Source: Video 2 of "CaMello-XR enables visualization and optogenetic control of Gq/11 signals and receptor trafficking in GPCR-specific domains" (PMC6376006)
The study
The authors build light-activated G protein-coupled receptors that carry their own fluorescent tags, and use them in cell lines and neurons to study calcium signalling and receptor trafficking. CaMello is mouse melanopsin (a Gq/11-coupled, blue-light-activated receptor) with mCherry in its third intracellular loop and the calcium sensor GCaMP6m at its C-terminus. CaMello-5HT2A also has the C-terminus of the human serotonin 5-HT2A receptor.

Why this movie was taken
It is part of the first tests of the constructs in HEK tsA201 cells; a companion movie shows CaMello without the added tail. Cells transfected with CaMello-5HT2A (label in frame) are imaged live by confocal microscopy in a single panel. Green is GCaMP6m, attached to the receptor and brighter when calcium rises; mCherry is not shown. The 476 + 495 nm laser light that excites GCaMP6m also activates the receptor, so stimulation continues throughout imaging. The recording is stated as 60 s; the compressed file has 35 frames, with no printed clock or scale bar.

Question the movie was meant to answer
Does the calcium signal change during continuous illumination in cells expressing CaMello-5HT2A, and if so, when, where and with what time course?

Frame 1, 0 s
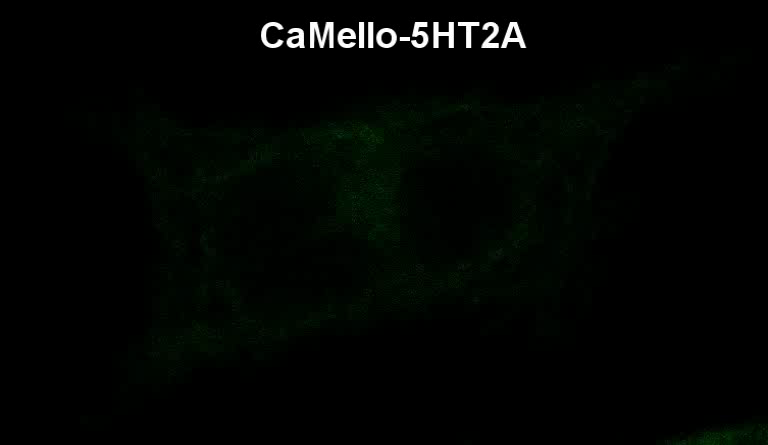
These HEK tsA201 cells, a human embryonic kidney line, have been given a melanopsin they do not normally make, and they are near calcium rest. When blue light isomerises its retinal, melanopsin should engage Gq/11. In other Gq-coupled systems this activates phospholipase Cβ, which makes IP3; IP3 opens receptors on the endoplasmic reticulum, and stored calcium floods the cytosol until SERCA and plasma-membrane pumps clear it. GCaMP6m is fused to the receptor's tail, so it reports calcium only where the receptor sits: at the plasma membrane and on any internal membranes carrying it. Because the imaging laser also activates the receptor, there is no true dark baseline; this frame is the closest to one.

GCaMP6m is faint throughout one broad, spread outline, as expected when most of the sensor is calcium-free and dim. Two large dark ovals inside it are probably nuclei, which a membrane-anchored sensor cannot enter. No boundary is visible between them, so this may be one cell with two nuclei rather than two joined cells. The sensor is brighter in the cytoplasm between the nuclei, probably because receptor-bearing ER or Golgi is dense there; locally higher calcium cannot be excluded. A separate cell at the field's edge is somewhat brighter, through more receptor or higher calcium. The test is whether continued light raises this signal, and whether it lasts.

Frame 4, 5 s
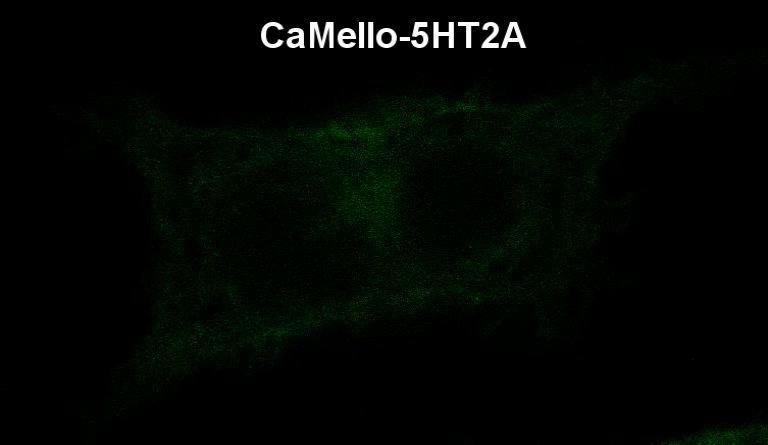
Calcium is probably beginning to rise throughout the central cell, or joined pair, after a lag of about 4 s under light. GCaMP6m does not rise before 4 s, then gains about 55 to 80% by 5 s in the main body: in the cytoplasm around the nuclei as well as along the upper, lower and side margins. The corner processes are still faint. The step rests on one frame but far exceeds the earlier flicker. The cell at the field's edge also steps up, by about a third from a slightly dimmed 4 s level, so it may share a small early response; part of the step could instead be common to the whole recording.

Such a delay fits a Gq cascade: active melanopsin must recruit enough phospholipase Cβ for IP3 to reach the threshold at which ER channels open and calcium release reinforces itself. That route is inferred; calcium entry could contribute. No initiation site stands out in this frame. The brightest places were already brightest at rest, so they probably reflect receptor density. The nuclei stay much darker than the cytoplasm, and their slight gain is probably haze from membrane above and below, consistent with a membrane-tethered sensor.

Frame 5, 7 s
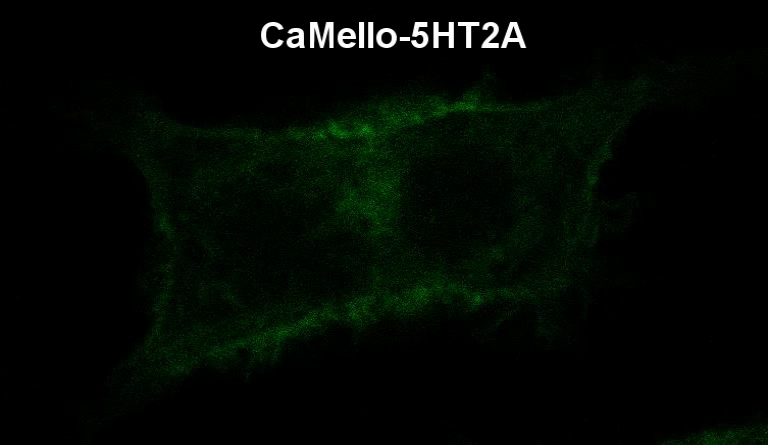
Calcium is still climbing in the central cell or pair, so the rise at 5 s was the start of a real response. GCaMP6m brightens over these 2 s by nearly half in the cytoplasm between the nuclei, and by about 70 to 90% along the upper, lower and side margins, where the side margins are now continuous rims. The corner processes barely change. The response therefore involves the whole main body, around both nuclei at once, but has not yet visibly reached the outlying parts. The cell at the field's edge shows no further gain.

Dense receptor at the plasma membrane makes the rims bright, but it would not by itself give them the larger proportional gain. Steeper calcium there, from entry or from nearby ER release, is possible, and a small focus shift could sharpen the rims. The quiet processes suggest that release begins in the ER-rich body and spreads outward, although faint processes are also the hardest place to detect a small rise. The continuing rise implies that calcium delivery still outpaces clearance.

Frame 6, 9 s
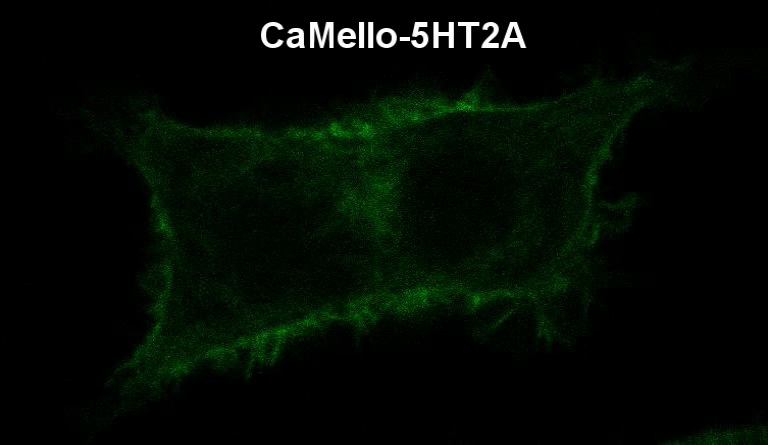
The calcium rise is moving outward in the central cell, nearly complete in its middle but still strong at its periphery. GCaMP6m gains only about 9% between the nuclei over these 2 s, against about 30% along the upper and lower edges and 70 to 80% along the side margins. The fine projections below the lower edge and the small membrane loop more than double in brightness, and the corner processes just begin to brighten. The projections are probably filopodia or retraction fibres.

A spread of IP3 or of regenerative calcium release from the ER-rich centre toward the periphery would give this order. Calcium entry, possibly store-operated, could add to the late surface gain, and thin projections have much membrane and little volume to fill. A small focus shift toward the substrate could also sharpen rims and reveal projections, and the softer border of one nucleus makes that a real concern. The outer margin is now sharply outlined, yet no membrane line separates the nuclei, so this is probably one binucleate cell. The cell at the field's edge does not brighten.

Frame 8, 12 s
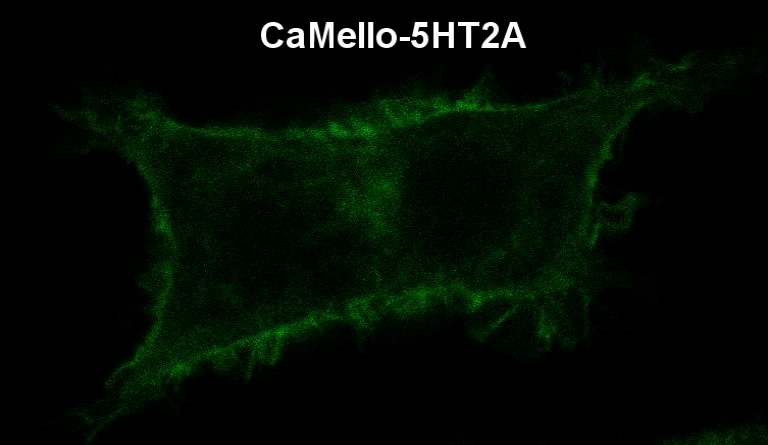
The calcium rise is reaching the outlying processes of the central cell while the main body levels off. Over these 3 s GCaMP6m gains only about 1% between the nuclei, 3 to 5% along the upper and lower edges and just over 10% along the sides, but it doubles or nearly triples in the corner processes, where faint haze resolves into thin strands. Traces of several were already present, so they are probably being revealed rather than growing.

The order so far, from centre to margins to processes over about 4 s, fits calcium release or its messenger spreading outward. Late calcium entry into thin processes could add to it. The processes probably lie close to the substrate, so a slight focus shift remains an alternative, and dim parts are the most affected by the file's compression.

In the body, delivery and clearance may be approaching balance. The flattening could also be the sensor filling up: GCaMP-family sensors are half-bright at about 100 to 300 nM calcium (PMC5138832), a level that strong Gq responses can exceed. The cell at the field's edge dims slightly.

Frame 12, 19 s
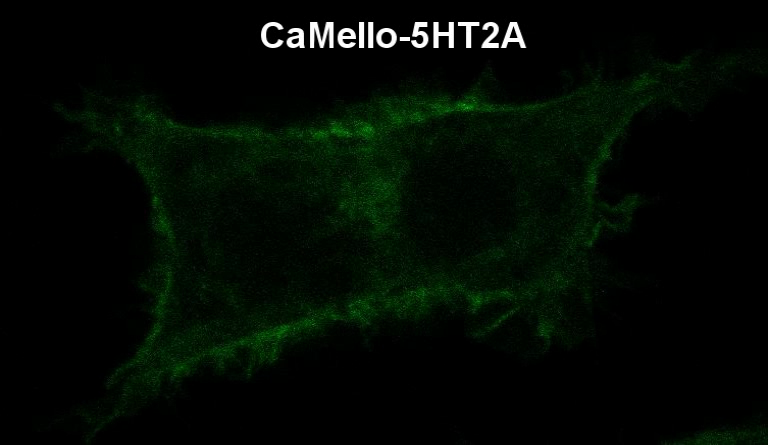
The central cell holds its calcium near the level reached at 12 s, then probably begins to lose some of it. GCaMP6m in the main body stays nearly level through 18 s, while the corner processes crest at about 14 s and then ebb. At 19 s every part dims together: by about 12% along both side margins, and by about 6% along the upper and lower edges and between the nuclei. Light is still driving the receptor, so a real decline would mean that clearance by SERCA and plasma-membrane pumps now slightly exceeds delivery, perhaps because ER stores are running down or Gq signalling is desensitising. If the sensor was near saturation during the level phase, calcium itself may have started to fall earlier.

The loss in the body rests mainly on the last frame. General bleaching fits poorly, since the cell at the field's edge does not dim with it and the level phase ends abruptly. A focus shift remains possible: one nucleus has a clearer border again, reversing the change at 9 s. The small membrane loop on one side narrows, probably through ordinary actin-driven movement.

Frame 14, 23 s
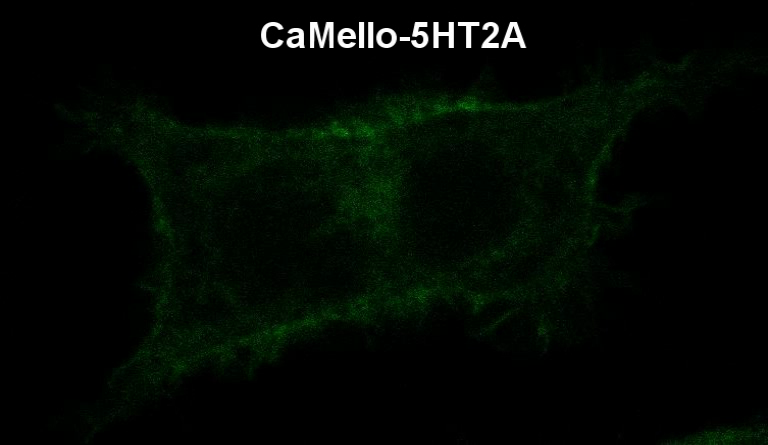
The central cell is now losing its calcium signal, which confirms the decline suspected at 19 s. GCaMP6m falls through 21 s to 23 s by 25 to 30% along the side margins and by about a third or more in two of the corner processes, until the side rims are again faint and broken. The upper and lower edges lose about a fifth, and the cytoplasm between the nuclei about a tenth. The parts that responded last are thus losing signal fastest, as expected if thin, membrane-rich processes clear calcium quickly once supply weakens, with receptor staying in place. Endocytosis is an unlikely cause, since it usually takes minutes and no new vesicles appear.

The light is still on, so delivery has probably fallen below clearance by SERCA and plasma-membrane pumps. Partly emptied ER stores, feedback on IP3 receptors or receptor desensitisation could each be responsible; the movie cannot separate them. The cell at the field's edge brightens by nearly a fifth over the same 4 s, which argues against falling laser power or general bleaching and may be a calcium rise of its own. The rims also soften as they dim, so a focus shift may exaggerate the loss.

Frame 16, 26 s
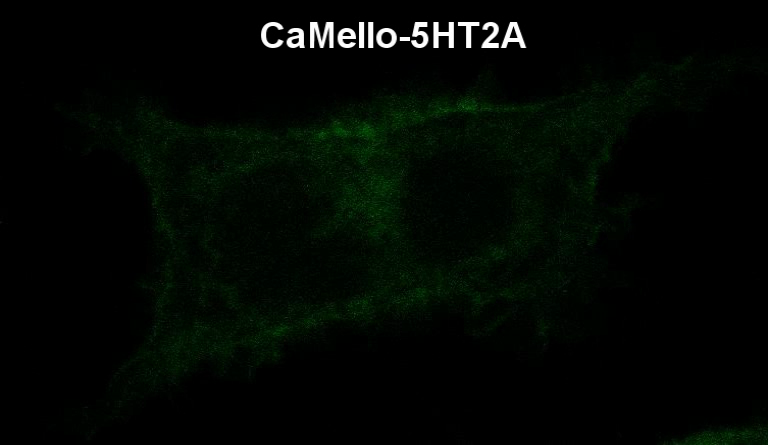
The central cell goes on losing calcium signal and is approaching its resting pattern while the light is still on. GCaMP6m dims at 25 s and again at 26 s, by nearly 30% along the side margins and 20 to 25% along the upper and lower edges; the small loop and fine projections fade almost out of view. The cytoplasm between the nuclei loses only about a tenth, so it again stands out, much as at the start.

Sensors of this family usually release calcium within about a second, so a decline spread over roughly 10 s probably follows calcium itself, with pumps steadily outpacing a weakening supply. There is no second rise so far, so this looks like one transient rather than an oscillation.

Both nuclei now have clearer borders. Dimmer membrane above and below them would reduce haze, but a focus shift away from the substrate would do the same and would exaggerate the surface loss. The cell at the field's edge holds its newly raised level.

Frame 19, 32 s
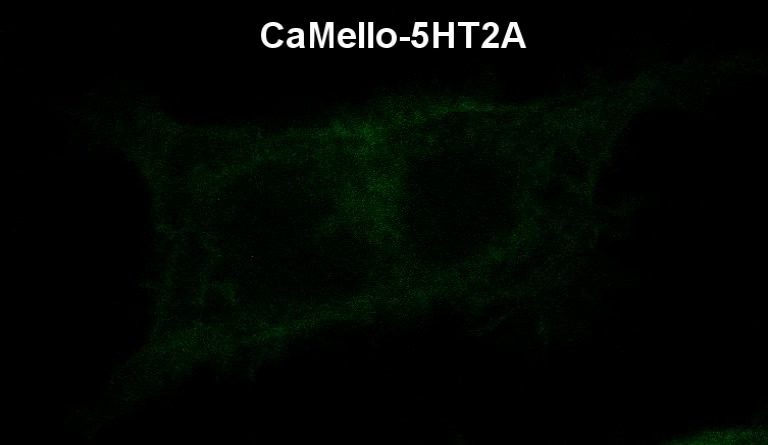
Calcium in the central cell is still falling under continuous light, at the surface and in the interior together. GCaMP6m drops by about a quarter along the side margins and upper edge over these 6 s, and by about 15% in the cytoplasm between the nuclei, which dims a little in every frame rather than in one late step. Clearance therefore still exceeds delivery, and no second rise interrupts the decline, so ongoing illumination is not sustaining the response. Store depletion and desensitisation remain equally possible causes; in HEK293 cells, melanopsin's light-driven calcium signal also peaks and then declines, faster with more arrestin and not when the tail's phosphorylation sites are removed (PMC4234672).

The cell at the field's edge stays at its raised level, which argues against a general loss by bleaching.

Dark pockets bounded by thin strands stand out clearly again near both side margins. They are probably vacuoles or gaps between membrane folds. They were visible at the start and were hidden while the rims were bright, so new endocytosis is not shown.

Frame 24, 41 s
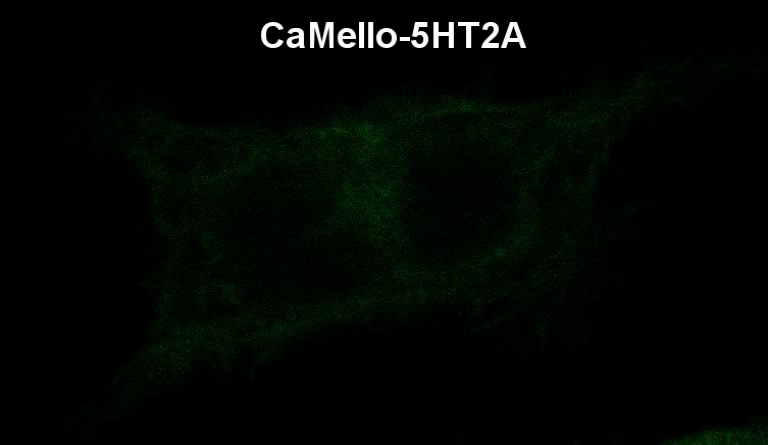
The central cell has nearly finished its calcium response and is settling slowly toward a floor, although the light is still on. GCaMP6m dims by only about 5 to 15% over these 9 s, far more slowly than between 19 and 26 s. The remaining loss is largest along the upper edge, with smaller losses at the lower and side margins and between the nuclei. The cytoplasm between the nuclei remains the brightest part of the cell, as it was at rest.

A fast fall followed by a shallow tail is expected when pumps clear calcium back toward rest and the gradient they work on shrinks. No second rise appears, so the receptor is not restarting release, whether because stores remain low or signalling is desensitised. Slow bleaching or focus drift could contribute to so small a loss, though the cell at the field's edge remains roughly steady. Without a dark baseline, full recovery cannot be proved.

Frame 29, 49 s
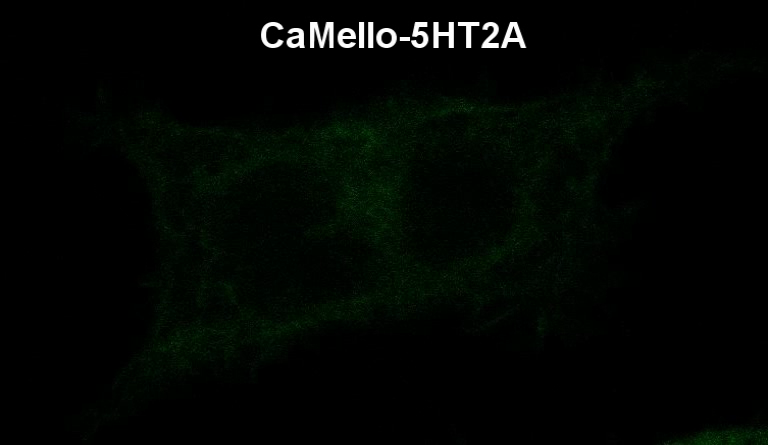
The central cell stays near the floor of its calcium response, with clearance and any remaining delivery almost matched although the light is still on. GCaMP6m changes by only a few per cent over these 8 s, at the margins and between the nuclei alike, so the pattern stays the same.

The floor is not quite the starting level: the main body is still about 1.4 to 1.6 times as bright as in the first 4 s. In other Gq-coupled cells an early release from the ER gives way to a lower phase sustained by store-operated entry (PMC3716919), and a small residue of that kind would fit. The cell at the field's edge is also about a third brighter than at the start, however, so a change common to the recording could explain part of it.

No second rise has appeared in more than 20 s since the main fall, so the receptor is not driving repeated release in this cell. Whether the ER is refilling cannot be seen, so depleted stores and desensitised signalling both remain possible.

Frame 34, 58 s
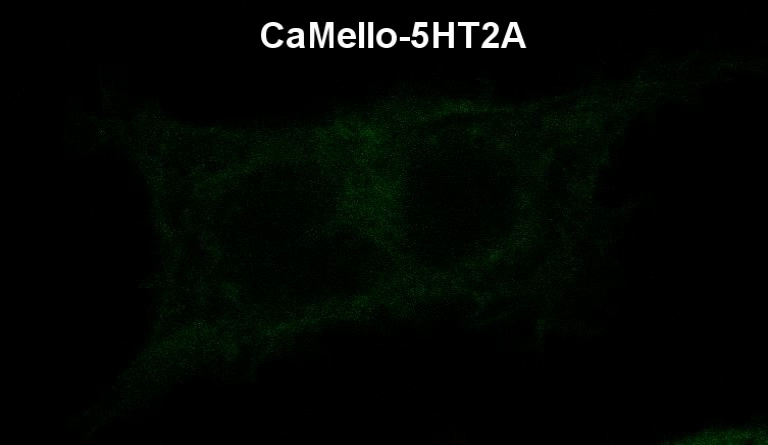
The central cell does not restart calcium release during these last 9 s of light, so delivery and clearance stay in balance at the floor. GCaMP6m along the margins and between the nuclei changes by no more than about 2%, within its frame-to-frame flicker, so even the slow tail has ended. The cell at the field's edge remains roughly steady at its raised level.

Over the recording, continuous light therefore gives one transient in this cell: a lag of about 4 s, a rise that starts in the body and reaches the margins and then the processes by about 12 to 14 s, a level phase to about 18 s, a main fall from about 19 to 26 s, then a slow tail. The floor shows that the response is not sustained at its peak, but not why. Desensitised signalling is one explanation; persistent IP3 could also keep ER channels open and prevent refilling. A dark pause followed by a second light pulse, or a direct test of store content, would help separate these.

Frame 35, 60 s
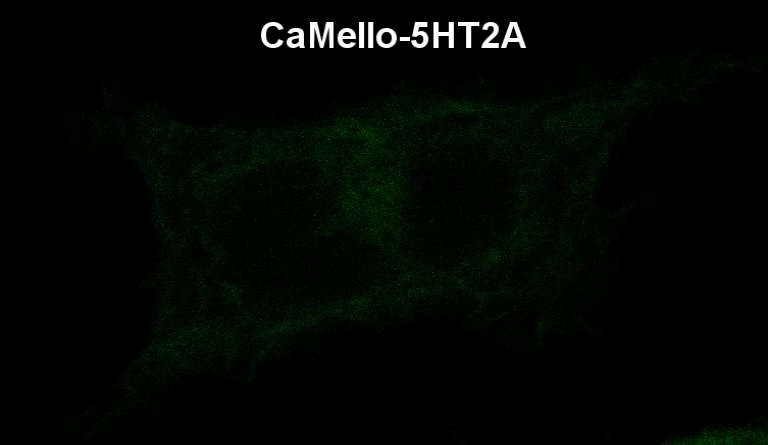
The central cell shows no new calcium event in the last 2 s, so the movie ends with calcium delivery and clearance near balance under continuous light. GCaMP6m along the margins and in the cytoplasm between the nuclei changes no more than it flickers between neighbouring frames. A few strands at the lower edge and side margin look slightly crisper without brightening overall, which fits noise or a tiny focus shift better than renewed release. The cell at the field's edge is also unchanged.

Light therefore produces one transient in this cell, with no second release in the roughly 35 s after the main fall. That rules out a response sustained near its peak, or repeated on this timescale, but not slower oscillations. In the companion movie of CaMello without the added tail, several cells brighten by about 5 s and still keep most of that gain at 60 s. The 5-HT2A tail may thus help end the response, but one field of each, with unknown expression levels, cannot show that. The edge cell is only a partial control, because just a sliver of it is in view and its own signal rose during the central cell's fall.

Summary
CaMello-5HT2A links a light-activated, Gq-coupled receptor to its own calcium sensor. Blue light should activate phospholipase Cβ, and IP3 should then release ER calcium, which pumps clear. This movie shows only the sensor end of that chain, and only where receptor sits.

GCaMP6m starts faint in the central cell, which is probably binucleate, and is brightest in the cytoplasm between its nuclei. After about 4 s of light the signal rises, half-complete at about 6 s between the nuclei, about 7.5 s at the side margins and 9 to 9.5 s in the corner processes. It stays nearly level until about 18 s, falls mainly from 19 to 26 s, fastest in the processes and side margins, and fades slowly to a floor from about 41 s. The floor is about 1.4 to 1.6 times the starting level. Clearance therefore overtakes delivery while light continues. Store depletion, IP3-receptor feedback or receptor desensitisation could explain this.

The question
The movie answers this partly. Yes, the signal changes under continuous light: the central cell makes one transient, with a lag of about 4 s, a rise from 5 to 12 s, a main fall from 19 to 26 s, and no second rise by 60 s. The 0, 9, 23 and 41 s frames show this course. The gain is about four- to sixfold at the margins and about two and a half-fold in the cytoplasm around the nuclei, and it proceeds from the centre outward. Focus shifts may exaggerate the surface changes, and sensor saturation may flatten the top. In the companion CaMello movie, several cells keep most of their gain to 60 s, so the transient is not inevitable under this imaging and the tail may shorten the response. With one fully visible cell here, no dark baseline and no mCherry reference, amplitude, generality and the tail's effect remain open.

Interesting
The rise runs from the centre to the processes over about 4 s, and the processes also fall first. Release in the ER-rich centre that spreads outward would explain the order of the rise, and quick clearance from thin processes the fall. I am fairly sure of the order and unsure of the cause, because a reversible focus shift toward the substrate could mimic it. Faster imaging in z-stacks would test this.

The surface rises and falls proportionally more than the interior. Calcium could be steeper beneath the plasma membrane, or internal receptor may sit where its sensor sees less calcium. Some of the fold gain in the faintest parts comes from a dark cut-off in the display, but cytoplasm that starts about as dim as the margins gains much less. Ratioing to mCherry, with a separate cytosolic sensor and calcium-free medium, would help.

The two nuclei probably share one cell. No membrane line separates them even when the outer margin is sharp, whereas touching cells in the companion movie share bright contact lines. My confidence is moderate, because an oblique contact could be missed. A membrane dye with a nuclear stain would settle it.

The edge cell is not a steady bystander. It steps up by about a third at 5 s, dims a little, then gains about a fifth to a quarter from 19 to 25 s while the central cell falls, and stays there. This could be its own small, delayed calcium response, but only a sliver is in view and focus could contribute. Imaging it whole, with mCherry and a carbachol challenge, would help.

